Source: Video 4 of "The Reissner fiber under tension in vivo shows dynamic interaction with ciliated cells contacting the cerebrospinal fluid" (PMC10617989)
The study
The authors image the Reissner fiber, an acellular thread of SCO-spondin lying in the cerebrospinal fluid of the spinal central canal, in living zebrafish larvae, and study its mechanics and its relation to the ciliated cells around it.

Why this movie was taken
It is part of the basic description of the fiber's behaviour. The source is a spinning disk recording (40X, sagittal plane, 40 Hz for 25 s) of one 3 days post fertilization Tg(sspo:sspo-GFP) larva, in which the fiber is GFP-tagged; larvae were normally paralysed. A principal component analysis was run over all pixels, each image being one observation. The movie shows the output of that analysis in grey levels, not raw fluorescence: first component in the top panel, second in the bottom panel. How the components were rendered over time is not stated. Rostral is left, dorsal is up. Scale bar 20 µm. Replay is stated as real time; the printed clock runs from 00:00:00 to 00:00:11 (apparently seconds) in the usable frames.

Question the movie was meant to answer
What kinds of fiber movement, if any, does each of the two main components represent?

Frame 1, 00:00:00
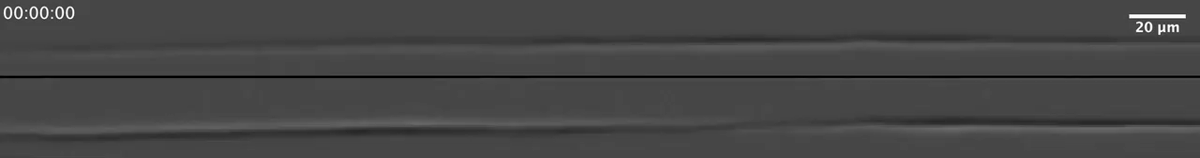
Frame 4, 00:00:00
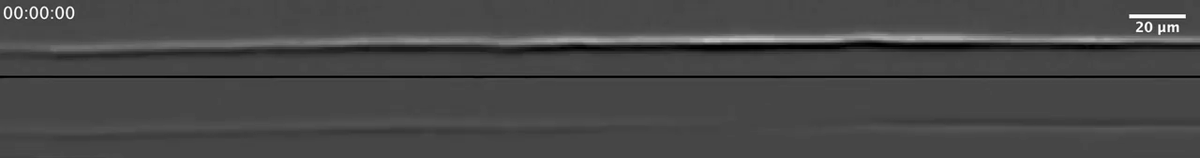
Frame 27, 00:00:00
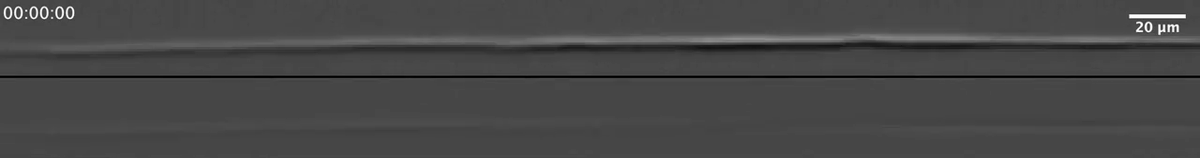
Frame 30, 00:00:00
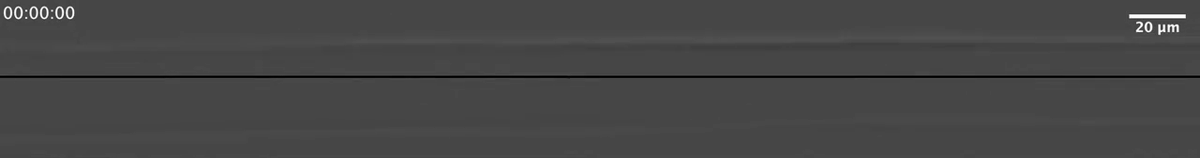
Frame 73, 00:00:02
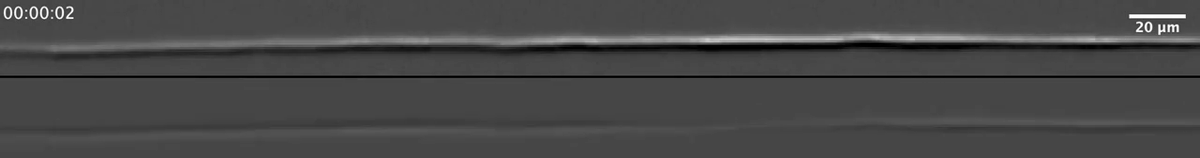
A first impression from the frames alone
The first 11 s are net dorsal and turn ventral late, so the unseen 14 s should be net ventral. In the frames the shared shift is light-dorsal and large for most of 0-4 s, and again during much of 5-9 s. From about 9.6 s it is mostly dark-dorsal, and its ventral peaks look weaker than the dorsal ones. Standard PCA centres the data, so a component's scores sum to zero over everything analysed. If all 25 s were analysed together, the rest of the recording should be net ventral. Inference: the leading component may owe much of its variance to a slow drift across the fiber's width rather than to the fast fluctuations, so 'first component' need not mean 'dominant fast movement'. Direction assumes that light marks where the fiber has gone.

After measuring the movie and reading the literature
Slow wander fills the main fiber movement component
In one recording of a thread in a zebrafish larva's spinal canal, about two thirds of the strongest movement component is a slow shift from the back towards the belly over several seconds, with fast jitter on top; whether the thread or the whole larva shifted cannot be told from this movie.

What cannot be tested comes first: this larva's raw frames and canal wall are not in the movie, so its slow shift may be fiber drift or body drift.

What is seen is clear. The top panel is one pattern, a light and a dark border along the fiber, multiplied by a signed score (98.3% rank one). A synthetic fiber confirms that such a score follows displacement (r 0.96-0.98). The file holds all 25 s, so the first reader's prediction can be checked, and it holds: +1.66 RMS units (dorsal) in 0-4 s, +0.74 in 5-9 s, negative from about 9.6 s, and -0.35 from 11.3 to 25 s. Cancellation is not exact; the early excess is about twice the later deficit. The imbalance is suggestive, not firm, against stationary nulls once the choice of split is allowed for (p 0.004-0.056).

Of first-component variance, 67-68% lies below 0.5 Hz, against 29% for the second. Much of this is the early excursion: from 11.3 s on it is 34%.

Slow dominance holds in 2 of 3 live recordings. Video 1 has it (59-68%); Video 10 does not (25%, by two methods). The fixed fiber's slow motion is only 10 nm SD against 89 nm live, although its share is high, so share without size misleads.

In Video 1 the wall moves 13 nm at slow rates, and subtracting it leaves a 61% slow share. However, wall and fiber correlate (r 0.70), so some shared motion or light leakage exists. This supports fiber motion in Video 1; for Video 4 it is only analogy.

The reader's inference is half right. The first component is not mainly fast movement in this recording. But drift does not create the ranking: after high-passing every pixel of Video 1, translation remains first with 53% against 13% for rotation, and its pattern is unchanged (cosine 0.98). Video 4's scores agree, though PCA on its own filtered frames could not be run.

The authors call the components translation and rotation (21.9% and 3.4%). Their Figure 1E1 shows slow swings, while Figure 1G shows only static patterns. I found no slow/fast split in the passages read, and displacement is measured from the 25 s mean. So 'translation' stands, and 'oscillation' covers only part of what the component contains here. The cause of the slow shift is untested. This is a modest caution about one analysis, largely ordinary behaviour of PCA on a wandering object.

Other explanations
1. Body or stage drift of this larva: not excluded (about 0.3-0.35). A rigid shift would give a PC1-like pattern. Against, by analogy only: in Video 1 the wall moves about a seventh to a tenth as much as the fiber; Video 10 fixed spots move 12-27 nm SD against 68-90 nm for the fiber. 
2. Display clipping or gamma: rejected. 
3. Bleaching or focus change: unlikely (0.05); PC1 is a light/dark pair that reverses sign. In the fixed Video 2 the raw-pixel first component is one-signed and nearly linear in time (R2 0.97; no paired lobes), which is what bleaching looks like here. 
4. Chance imbalance of a stationary fluctuation: about 0.1 (split-independent p 0.004-0.056). 
5. Aliasing of ciliary beat at 15 Hz sampling: could misplace fast power, but does not readily make a several-second one-way excursion (inference).

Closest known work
Nearest opened: PMC10617989, the source itself (passages read). Same: translation is PC1; Fig 1E1 plots slow wander. Left as new: the 67-68% slow share, the dorsal-to-ventral course of this recording, and the check that translation stays first without the slow band. PMC7591253 (opened by keyword; no match for dorsoventral, oscillation or drift). PMC6089837 and PMC6989091 (search abstracts only): fiber discovery and ciliary canal flow. The source cites Troutwine et al. 2020 for slow rostrocaudal translation, another axis; not found or opened. That slow trends load on leading components is general statistical knowledge (memory; searches 26, 30, 32 gave no direct match).

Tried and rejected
Video 4 as the same recording as Video 1: high-pass correlation 0.07 at zero lag, no evidence. Clipping and gamma as causes. Drift as the reason translation ranks first: rejected in Video 1 by pixelwise high-pass PCA. Video 5 as a longer test: fiber 0.16-0.18 px and somata 0.15 px, uninformative. Exact zero sum of scores: not met, cause unknown. Tracking noise hiding slow motion in Video 10: rejected; the cross-spectrum of two separate fiber stretches also gives 25%. The share alone does not distinguish live from fixed: the fixed fiber's tiny motion is 82-94% slow, so amplitude has to be given with it. Score as displacement: synthetic fiber gives r 0.96-0.98.

